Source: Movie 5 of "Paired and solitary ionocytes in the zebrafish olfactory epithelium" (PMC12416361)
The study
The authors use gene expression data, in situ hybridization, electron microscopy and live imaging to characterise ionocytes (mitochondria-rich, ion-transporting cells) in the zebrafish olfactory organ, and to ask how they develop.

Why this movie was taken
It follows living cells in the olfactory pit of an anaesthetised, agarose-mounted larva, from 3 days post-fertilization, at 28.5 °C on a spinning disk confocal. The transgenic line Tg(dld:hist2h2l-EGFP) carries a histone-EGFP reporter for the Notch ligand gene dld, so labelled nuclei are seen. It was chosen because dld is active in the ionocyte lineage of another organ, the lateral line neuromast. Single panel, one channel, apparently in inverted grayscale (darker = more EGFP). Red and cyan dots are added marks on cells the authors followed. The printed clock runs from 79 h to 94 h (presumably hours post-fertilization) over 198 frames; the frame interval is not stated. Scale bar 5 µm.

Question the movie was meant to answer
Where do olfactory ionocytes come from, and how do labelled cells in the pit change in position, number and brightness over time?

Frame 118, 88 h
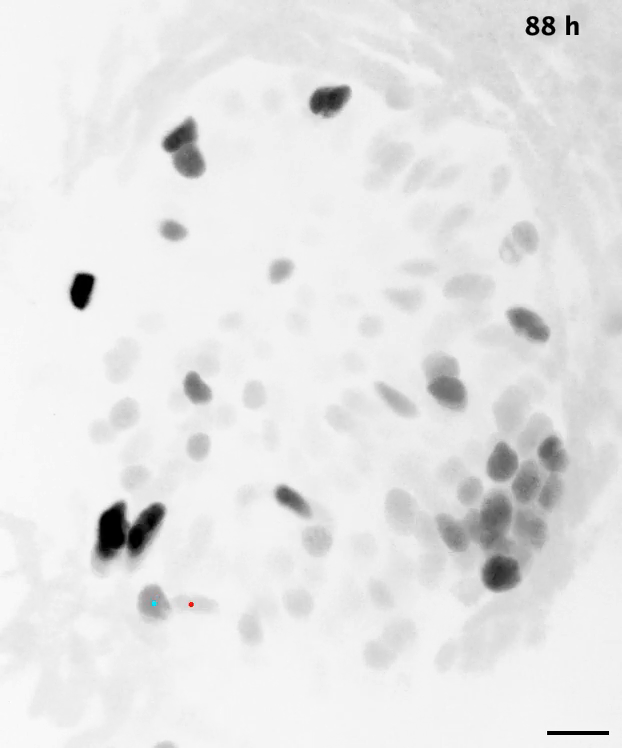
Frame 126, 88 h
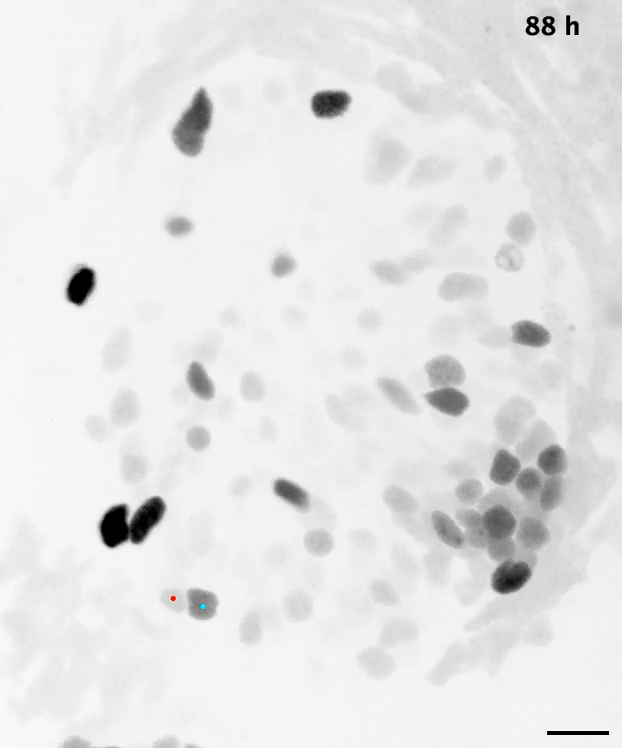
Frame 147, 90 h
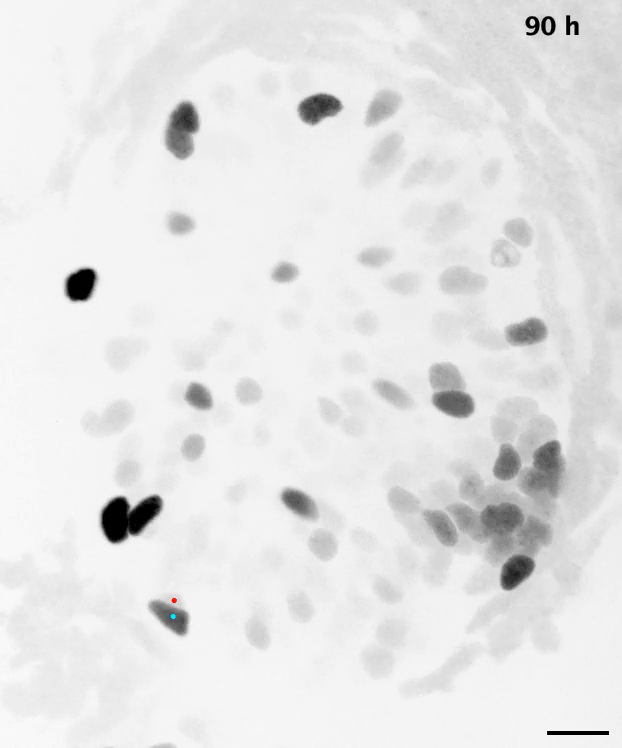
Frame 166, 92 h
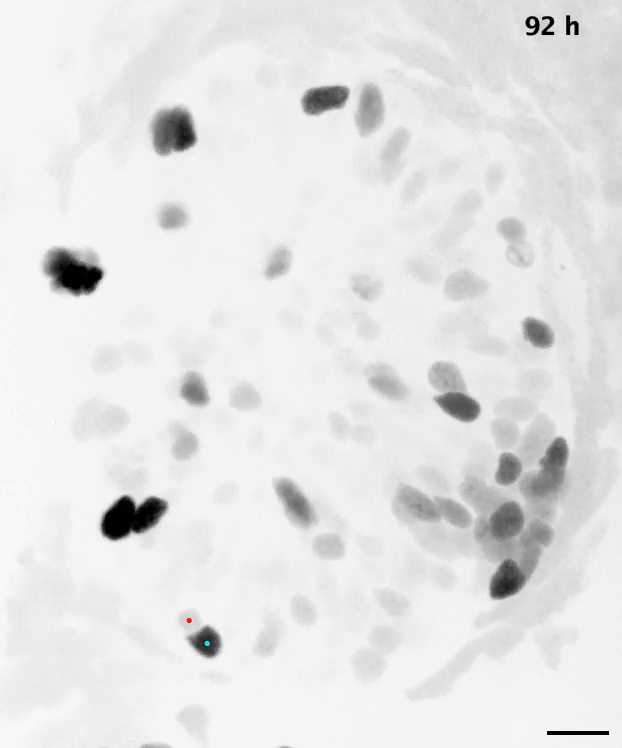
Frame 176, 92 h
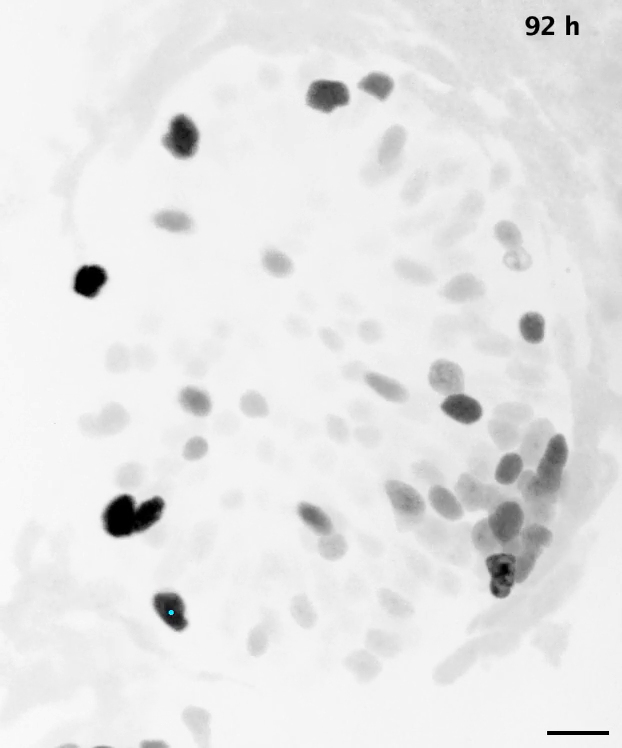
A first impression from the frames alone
A solitary dld-high cell seems to gain a partner late, from the rim, and the newcomer starts to turn around it. Seen: the strong cell has no visible partner for about 8 h. A weakly labelled, tapered nucleus shows at the rim near frame 113 and is lost again. It, or another like it, returns by about frame 136, reaches inward, and draws back to a compact form at the rim near frames 175-176. It then comes within roughly 3-4 µm of the strong cell and passes from beside it to its pit-interior side by frame 198, about a quarter turn. Its label rises to nearly match the strong cell's. Known: turning is described for young sister pairs in neuromasts. Inference: the pair may be assembled by a cell arriving beside an established one, not by a recent division, since none was seen. An old, unlabelled partner switching on dld, or movement through depth, would look similar.

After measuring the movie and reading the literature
A lone marked cell gains a late neighbour
In one larval fish nose, a bright marked cell that had looked alone for about eight hours was approached by a fainter cell from the rim, which brightened and swung a quarter turn around it; one comparable approach was seen in a second movie, but whether either makes a lasting pair is untested.

The tests that would decide the interpretation (depth, membrane contact, lineage, an ionocyte marker) cannot be run on a single-channel projection. What follows is therefore firm on movement and weak on meaning.

The observation holds, for one newcomer at one cell. A dld-high nucleus at the upper rim looks alone until frame 106, about 8 h, although a paler lobe in the first frames may be a nucleus stacked in depth. A faint nucleus then emerges from the hazy rim, tapers, comes within 41 px and sinks back by about 119-120. A nucleus, probably the same one, re-emerges at 129-135.

From there it can be followed. Its signal rises from 48 (frame 110) to 144 grey levels while the strong cell fades slightly and field values stay nearly flat. It nears to 32 px and passes to the pit-interior side, 85 degrees in 14 frames. Against a steady joining, it was as close on its first visit, moved off to 74 px, and ends at 46 px. 'Starts to turn' is fair; 'rotates' is not. The scale bar may be about twofold short.

Movie 4, with the same reporter, gives one comparable event. Two faint rim nuclei travel together and part at frames 83-85. One closes on an established strong cell from 112 to 32 px and is still alongside at the end. Two facts cut the other way: the pair began beside that same cell, so this may be a return, and the other member came near a different strong cell and left it. In all, 2 of 5 strong singles noted gained a neighbour and 3 did not; 1 of 5 pairs noted separated. These are counts by eye.

The best reading is the arrival of a separate, motile cell beside an older one. Its low starting label argues against a very recent division of the strong cell, since histone-GFP is stable. Whether the result is a new pair, a third cell beside an unseen dld-low partner, or passing neighbours is undecided; the three are about equally likely.

The paper reports pairs appearing at the edge and brightening, and multicellular complexes in electron microscopy. It does not describe a late arrival at a single cell. The nearest opened work, on neuromasts, has sister pairs that invade together. What remains new is two events in two movies: a lead worth tracking in the original stacks. The key 2021 neuromast paper was not accessible, so absence from print is only weakly tested.

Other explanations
1. Passing neighbours, for example peripheral solitary ionocytes: 28%. For: both lie near the rim; distance ends at 46 px; an S4 cell approached a strong cell and left. Against: the S4 partner stays alongside for about 40 frames.
2. Third cell joining a pair whose low-dld member is unseen: 25%. For: neuromast sisters become dld-high and dld-low; three-cell complexes in the source EM; paler lobe at the start. Against: no faint partner seen in stretched crops.
3. A relative or former companion returning: 12%. For: the S4 rim pair starts beside the strong cell one member later joins. Against: in S5 no such cell is seen before frame 106.
4. Old resident partner that switches on dld: 8%. For: label rises. Against: it emerges from the rim band and retreats.
5. Depth or focus effect: 7%. For: single projection. Against: progressive lateral movement with flat field values.

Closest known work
Nearest opened: PMC11528218 (passages read). Same dld:H2B-EGFP reporter, neuromast ionocytes: one progenitor divides, the two become dld-high and dld-low and invade as a pair. Same: motile pairs from outside, asymmetric label. Differs: partners are sisters; no late arrival at an older single cell in the passages read.
PMC12416361 (source, opened in passages): same animals; edge appearance and brightening of pairs, and static multicellular complexes. Differs: no late joining or separation described.
PMC5702049 (not opened, abstract): about 30% of intestinal organoid sisters lose contact after division; other tissue, no re-joining.
What is left as new: one late arrival and quarter turn here and one comparable approach in S4. Peloggia et al. 2021 was not found by search and preprint PMC11580993 could not be read, so absence from print is weakly tested.

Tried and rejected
Display rescaling or bleaching as the cause of brightening: rejected, field values nearly flat and strong cell fades. Repeated frames: none. Division of the strong cell at 106: not supported; the newcomer emerges from the rim band at low label. First tracker rejected because it merged nuclei. S4 distances after frame 164 rejected because nuclei merge. Absolute micrometres not relied on. A general rule that close approach means joining: rejected, one S4 cell came close and left. A general rule that companions exchange partners: rejected, 1 of 5 pairs noted separated.

